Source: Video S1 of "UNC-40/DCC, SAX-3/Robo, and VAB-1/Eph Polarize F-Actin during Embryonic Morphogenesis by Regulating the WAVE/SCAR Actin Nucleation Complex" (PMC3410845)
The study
The authors film living C. elegans embryos during epidermal morphogenesis, when epidermal cells migrate ventrally to enclose the embryo, and test what three axonal guidance pathways do to F-actin there.

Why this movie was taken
It compares F-actin in six labelled panels. Top: wild type, gex-3(zu196) (WAVE/SCAR actin-nucleation complex component), unc-40(n324) (DCC, netrin receptor). Bottom: unc-6(ev400) (netrin), sax-3(ky123) (Robo), vab-1(dx31) (Eph receptor). F-actin is marked in the epidermis by plin-26::VAB-10 ABD::GFP (actin-binding domain). Colour is intensity, not a second marker; the matching figure uses a "Fire" scale, blue low to yellow high. Spinning-disk confocal stacks, projected, 23°C, taken every 2 min. Movies start at the onset of epidermal migration and run about 40 min by the caption; about 33 distinct frames would be longer at 2 min each, so frame timing is unsure. The unc-6 panel stops earlier. No clock or scale bar; views may differ between panels.

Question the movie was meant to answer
How do the level and distribution of epidermal F-actin, and the behaviour of epidermal cells, compare between each mutant and wild type over time?

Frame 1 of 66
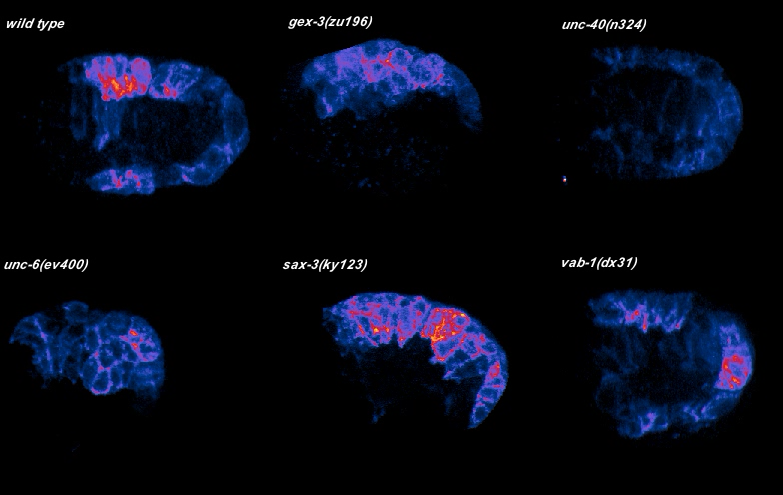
The epidermis of these six embryos is beginning ventral enclosure. It arises as a dorsal and lateral sheet, and its ventral edge cells crawl over underlying neuroblasts until the left and right sides meet and seal at the ventral midline. From other work, WAVE/SCAR, which includes GEX-3, activates Arp2/3 downstream of Rac to build the branched actin that pushes these edges forward, and losing it blocks enclosure. The experiment asks whether netrin (UNC-6) and its receptor UNC-40, SAX-3/Robo and the Eph receptor VAB-1 tune that actin. VAB-1 also acts in the neuroblasts, so its loss may affect the epidermis indirectly.

In wild type the ventral side is still open: epidermal flanks border a gap, and the VAB-10 actin-binding probe is strongest in clusters of cells on both flanks, concentrated on one flank toward the free edge, where protrusion would be expected. Faint stripes inside the gap are probably dorsal epidermal cells, which carry the same probe and show through the open ventral side; they are not cells crossing it. The unc-40 epidermis carries little F-actin signal and unc-6 is modest, mostly at cell borders. The gex-3 sheet keeps substantial signal in its cells and along their outlines, so some of its F-actin probably does not need WAVE; in other work a CDC-42 and WASP route also feeds Arp2/3 (PMC7151205). The sax-3 epidermis is rich in F-actin across many cells; vab-1 has a strong posterior patch. The gex-3, unc-6 and sax-3 embryos show mainly one flank, so views and possible transgene variation make these rankings provisional.

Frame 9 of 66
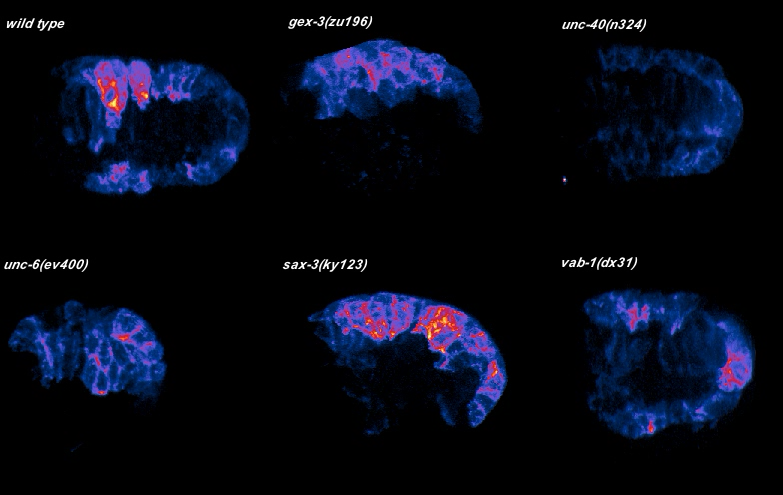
Wild-type leading cells are now elongating toward the ventral midline. On the more strongly labelled flank, two anterior cells stretch from compact blocks into wedges. Their F-actin-rich fronts move progressively into the open gap, and a notch opens between them as they advance as individual fronts. The VAB-10 probe stays strongest near those fronts, as expected if WAVE-driven branched actin pushes the membrane forward while contacts hold the rear in the sheet. The opposite flank advances little, though its F-actin shifts toward the free edge; embryo tilt may exaggerate this difference.

The gex-3 sheet rearranges its F-actin into patches, but its ventral margin barely moves: actin is present yet yields little protrusion. The sax-3 cells keep abundant F-actin, increasingly near the anterior cluster's ventral edge, without comparable advance, so quantity alone does not predict migration. The unc-40 epidermis remains dim, and unc-6 signal stays mostly junctional. In vab-1, the posterior patch weakens while the flanks remain apart.

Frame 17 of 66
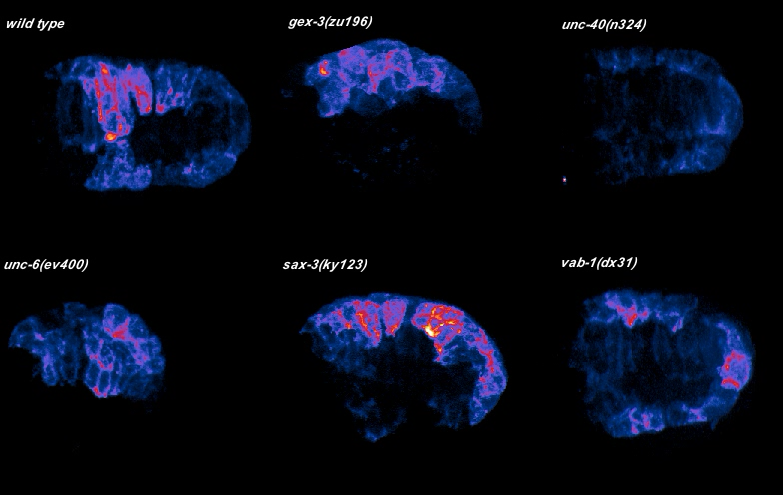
Wild-type leading cells are now bridging the ventral gap anteriorly. The strongly labelled front cell stretches into a long column, with F-actin along its sides and at its tip, while the opposite flank sends up a dimmer protrusion to meet it, so both sides migrate after all. Weak signal spans the gap before an F-actin focus appears where the fronts meet. That focus is probably actin gathering at a nascent contact; in other work, opposing leading cells quickly assemble cadherin-catenin junctions there. The next cell back lags, and the posterior pocket stays open.

No mutant shows comparable closure. The sax-3 sheet partly separates into wedge-shaped cells and concentrates F-actin at the posterior cluster's ventral edge, yet that edge scarcely advances. The gex-3 margin stays retracted despite patchy F-actin. The vab-1 flanks remain apart, and its posterior patch persists while slowly losing signal, perhaps partly by bleaching. The unc-40 signal stays low. In unc-6 the anterior cells lengthen a little toward the ventral side, while a dorsal cell rounds up and bulges outward.

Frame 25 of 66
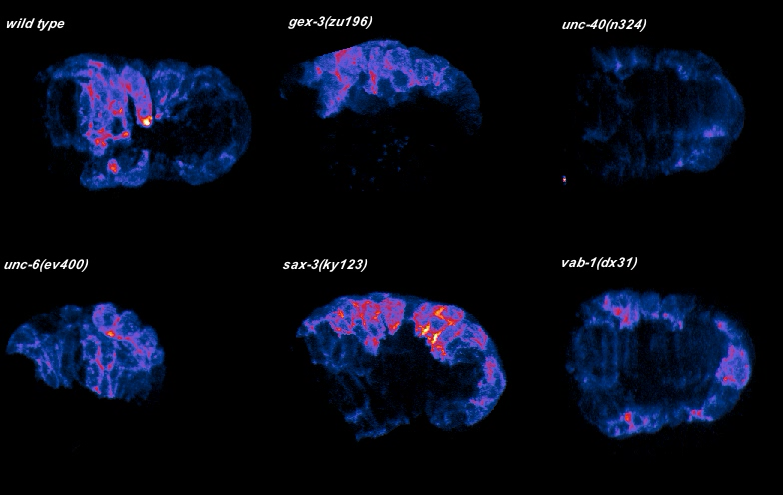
Wild-type leading cells are now moving actin activity from the first crossing to the next front. At the anterior meeting zone, the compact F-actin focus spreads into a band across the column's tip, then breaks into patches, perhaps as a protrusive front gives way to contact-associated actin. The opposite cell develops its own focus and a brighter posterior margin, but the faint signal between the two thins and a dark cleft appears. The earlier contact is therefore not shown to be a stable seal; partial withdrawal or simple loss of F-actin from the bridge could explain this.

The next cell back concentrates F-actin at its tip, which becomes the panel's strongest spot, and it now advances clearly faster than in the previous interval, though still more slowly than the first cell did while crossing. The coincidence fits actin assembly driving this front forward, though contraction could also brighten it.

The sax-3 posterior cluster redistributes its abundant F-actin without clear advance, while the anterior cluster extends slightly ventrally. The gex-3 margin stays retracted and the vab-1 flanks stay apart. The unc-40 epidermis remains dim overall but gathers a brief, weak F-actin focus in an anterior cell at its free edge. The unc-6 anterior and middle cells become narrow columns, with F-actin along their long sides, while their ventral margin barely moves; dorsal cells bulge further.

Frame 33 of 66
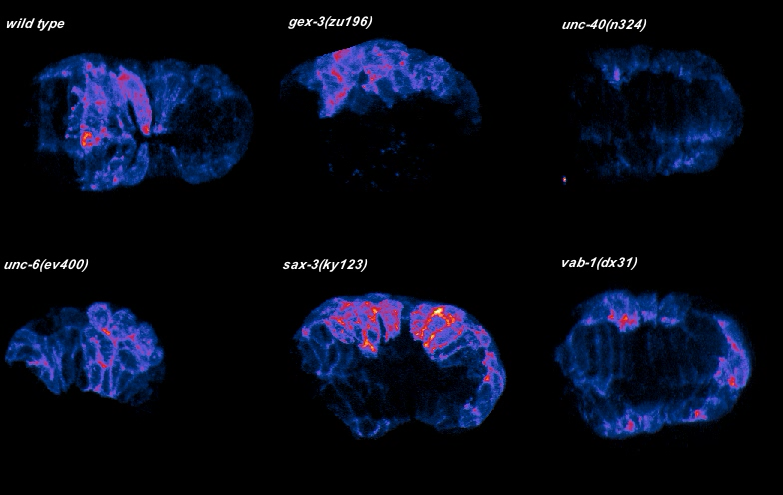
Wild-type leading cells resume closing the anterior gap, and the cleft left earlier is largely filled again. A compact F-actin focus flares and fades within the column itself; F-actin then links the two sides as a band along the meeting line and gathers at its anterior end. This makes renewed contact likely, with actin reorganizing along a young junction, though the probe cannot prove adhesion.

Just behind, the second cell narrows and advances ventrally, keeping F-actin at its tip as the brightest spot fades. The opposite flank's margin sharpens toward it, leaving a thin slit. Fainter cells behind it stretch toward the same point, and one briefly concentrates F-actin at its tip. The posterior pocket remains open; in other work, it closes partly by purse-string contraction, which is not yet evident here.

The unc-40 anterior cells have begun to migrate: a small prong with a weak F-actin focus grows ventrally into the gap, a late start compared with wild type. The sax-3 anterior wedge brightens at its tip with modest advance, while posterior F-actin resolves into cell outlines, suggesting a more cortical or junctional pool. The gex-3 margin stays retracted and vab-1 flanks stay apart. The unc-6 cells remain columnar with mostly border F-actin and little further ventral gain.

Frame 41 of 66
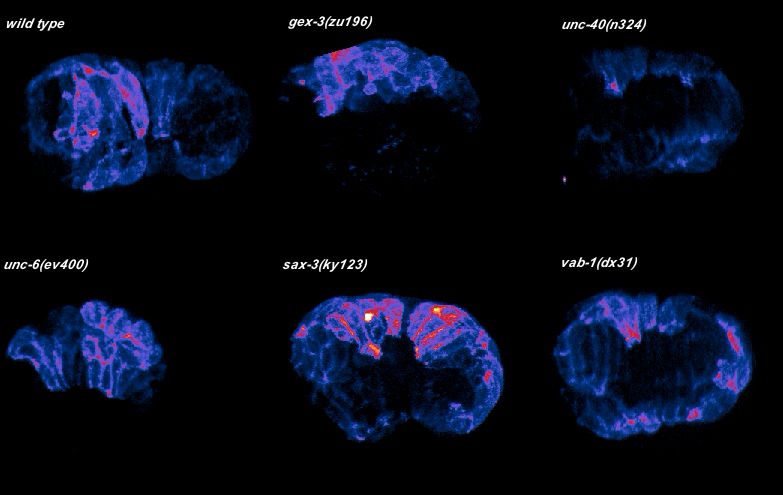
Wild-type leading cells now carry closure backward from the first crossing to the second. The second cell's F-actin-rich tip reaches the opposite flank's margin and the midline slit there closes, leaving a cleft between the first and second cells. The fainter cells behind converge on the same point, forming a short F-actin bar at their tips as the adjoining gap narrows. This may be the start of pocket closure, but no continuous actin ring supports a purse string yet. At the anterior contact, a compact F-actin focus flares, then quickly disperses into patches, suggesting local contraction or rapid turnover.

In vab-1, anterior cells on one flank stretch into a wedge with F-actin at its tip, so these cells can still protrude, though the flanks remain far apart. The unc-40 prong keeps lengthening and rebuilds a weaker tip focus. The sax-3 posterior cells lengthen, with F-actin along their borders and ventral tips, yet their edge gains little ground. The gex-3 margin becomes lobed without advancing, consistent with poor WAVE-driven protrusion; the unc-6 cells stay elongated behind a margin that barely moves.

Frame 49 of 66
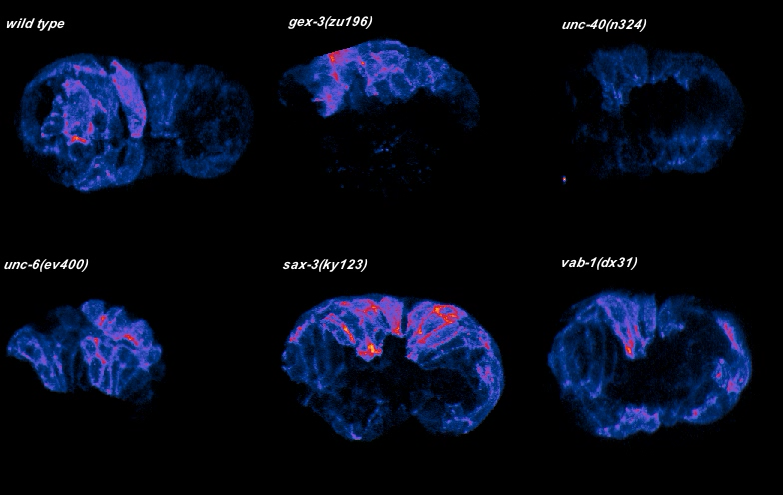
Wild-type leading cells are now consolidating the ventral midline. In the anterior column, scattered F-actin foci give way to a bar along the line where opposing cells meet, which brightens at the end of the interval; this fits contact-associated actin and perhaps local tension. The second cell keeps its contact, but its tip focus fades and its F-actin evens out, as expected if protrusion subsides on arrival. Behind it, the tip bar lengthens along the slit and briefly flares. This is organized edge actin, though still not a complete ring around the posterior pocket. The cleft between the first two cells narrows but persists.

The vab-1 wedge advances steadily with F-actin along its length and tip, yet stays far from the opposite flank. The unc-40 cluster extends by a similar amount while its tip focus fades, so extension does not require a bright focus. The sax-3 anterior tip stays F-actin-rich and gains little ground; the gex-3 margin remains stalled. The unc-6 recording ends at frame 45, with elongated cells whose ventral margin has gained little; with one flank in view, closure at the midline cannot be judged there.

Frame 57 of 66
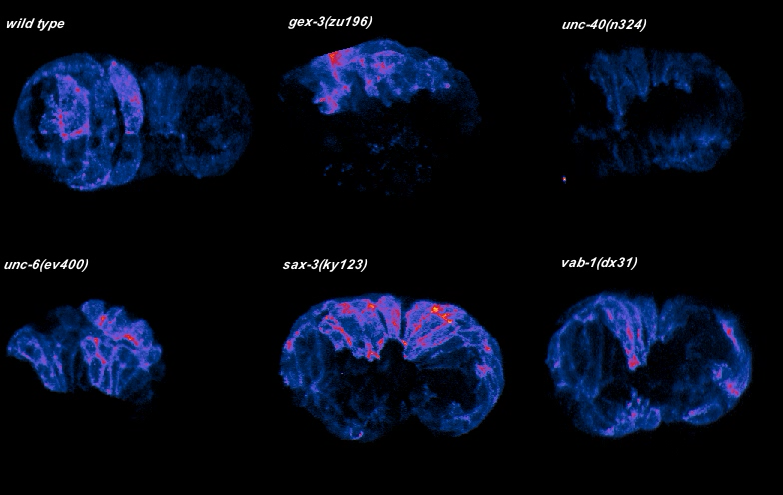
Wild-type leading cells hold their ventral contacts while the strongest midline F-actin subsides. In the anterior column, the intense meeting-line F-actin fades to a weaker bar while signal outlines a straighter-sided cell, consistent with a shift from protrusion to a cortical or junctional pool. The second cell broadens at its tip and retains a short contact bar, and the cleft in front of it persists. The bar behind it stays thin and punctate up to the posterior pocket, with no complete contractile ring visible.

The unc-40 cluster tapers and elongates until its tip comes close to faint, broken signal on the far side, so cells with weak F-actin signal can still cross much of the gap, later and more slowly than wild type. Dorsal epidermis showing through could supply part of that far signal. The vab-1 wedge also advances, and the opposite flank sends out thin F-actin-rich spikes that thicken into a protrusion aimed at it, leaving roughly a fifth of the starting gap; both embryos stay open behind.

In sax-3, the anterior tip focus weakens and the cleft between clusters narrows, with little ventral advance. The gex-3 margin remains stalled; the stopped unc-6 panel is uninformative.

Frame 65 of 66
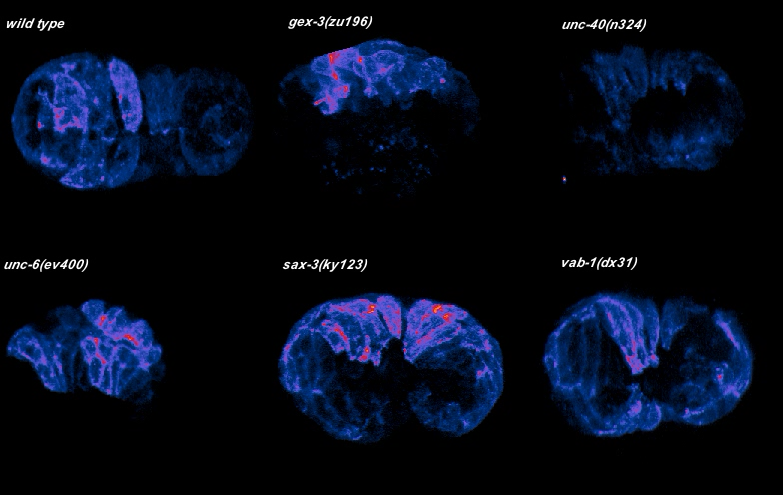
Wild-type leading cells are holding the ventral midline while contact-associated F-actin keeps turning over. In the anterior column, the midline signal briefly sharpens into a straight band reaching past the cell's sides, then breaks into patches as the cell dims, so repeated assembly or contraction at a young junction is likely. The second cell keeps its contact, and small foci line the seam behind it. No contractile ring appears at the posterior pocket.

The vab-1 wedge and the opposing protrusion come almost point to point, and the wedge then broadens at its tip as a neighbouring cell draws alongside. A narrow gap persists to the last frame, so arrival is delayed and no seal is seen. The unc-40 cluster stays elongated, but its faint tip frays and dims before that recording ends at frame 61; partial withdrawal or bleaching could explain this. The sax-3 tip regains a focus without advancing, and gex-3 keeps its anterior F-actin foci behind a stalled margin until its recording ends at frame 63. Across these embryos, productive protrusion and contact distinguish wild type better than F-actin abundance does.

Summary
Epidermal cells enclose the embryo by crawling ventrally from both flanks and joining at the midline. In other work, WAVE-driven branched actin powers their leading edges. Every image is shown twice, leaving 33 time points; a companion movie with the same doubling carries a clock at 2 min per image, so frame 65 is probably near 64 min rather than the caption's 40. In wild type, an open gap at frame 1 is bridged anteriorly by frames 13–17 (about 12–16 min) as F-actin-rich cells elongate. The contact thins around frames 19–25 and refills by frame 33 (about 32 min). The second cell arrives by frame 41 (about 40 min), and F-actin then turns over along the midline while edge actin and small foci line the posterior seam. The gex-3 margin stays retracted. The sax-3 cells lengthen but gain little ground. The unc-40 cells start migrating slowly around frames 25–33 and vab-1 around frame 35, at roughly a third of the wild-type crossing speed; they near the opposite side around frames 57–61 without a visible seal. The unc-6 cells become columnar with little ventral gain. Recordings end early in unc-6 (frame 45), unc-40 (61) and gex-3 (63).

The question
The movie answers partly. Behaviour differs clearly: wild type crosses the gap anteriorly (frames 13–41), whereas no mutant here closes by its last image. F-actin distribution differs too. Wild type concentrates it at advancing tips, then at contacts; gex-3 keeps patchy signal behind a stalled margin; sax-3 holds abundant tip and border F-actin with little advance (33–65); vab-1 forms a tip-enriched wedge late (35–65); unc-6 is largely at cell borders. Levels look lowest in unc-40, modest in unc-6 and high in sax-3, with gex-3 and vab-1 retaining substantial signal (1, 17). One embryo per genotype, side views of gex-3, unc-6 and sax-3, possible transgene variation and dimming over time prevent firm ranking. Embryos also vary: in companion movies, a panel labelled vab-1 reaches an F-actin-rich anterior crossing, and unc-6 and sax-3 leading cells advance further than here.

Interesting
1. Wild-type midline F-actin flares and disperses repeatedly (frames 17–65), and the first contact briefly thins. Opposing cells may test and reinforce a young junction through pulses of assembly or contraction. The pulses are fairly clear; their cause is not. Faster imaging with HMR-1/cadherin and NMY-2/myosin markers would separate adhesion, contraction and turnover.

2. Long, striped anterior cells become clearer in vab-1 and sax-3 although the ventral margin remains open (from about frame 21). They are probably dorsal epidermal cells, which carry the same probe, seen through the open ventral side, so dorsal rearrangement may proceed while ventral enclosure stalls. I am moderately sure for vab-1, less for the tilted sax-3 embryo, and rotation or focus could contribute. Depth-resolved stacks with a junction marker and lineage tracking would test this.

3. The unc-40 cells extend with weak F-actin, while sax-3 cells stall with much more. Actin architecture, polarity or the neuroblast substrate may limit migration. The contrast is suggestive at one embryo each. Epidermis- versus neuroblast-specific rescue, combined with WAVE and Arp2/3 imaging, could distinguish these.

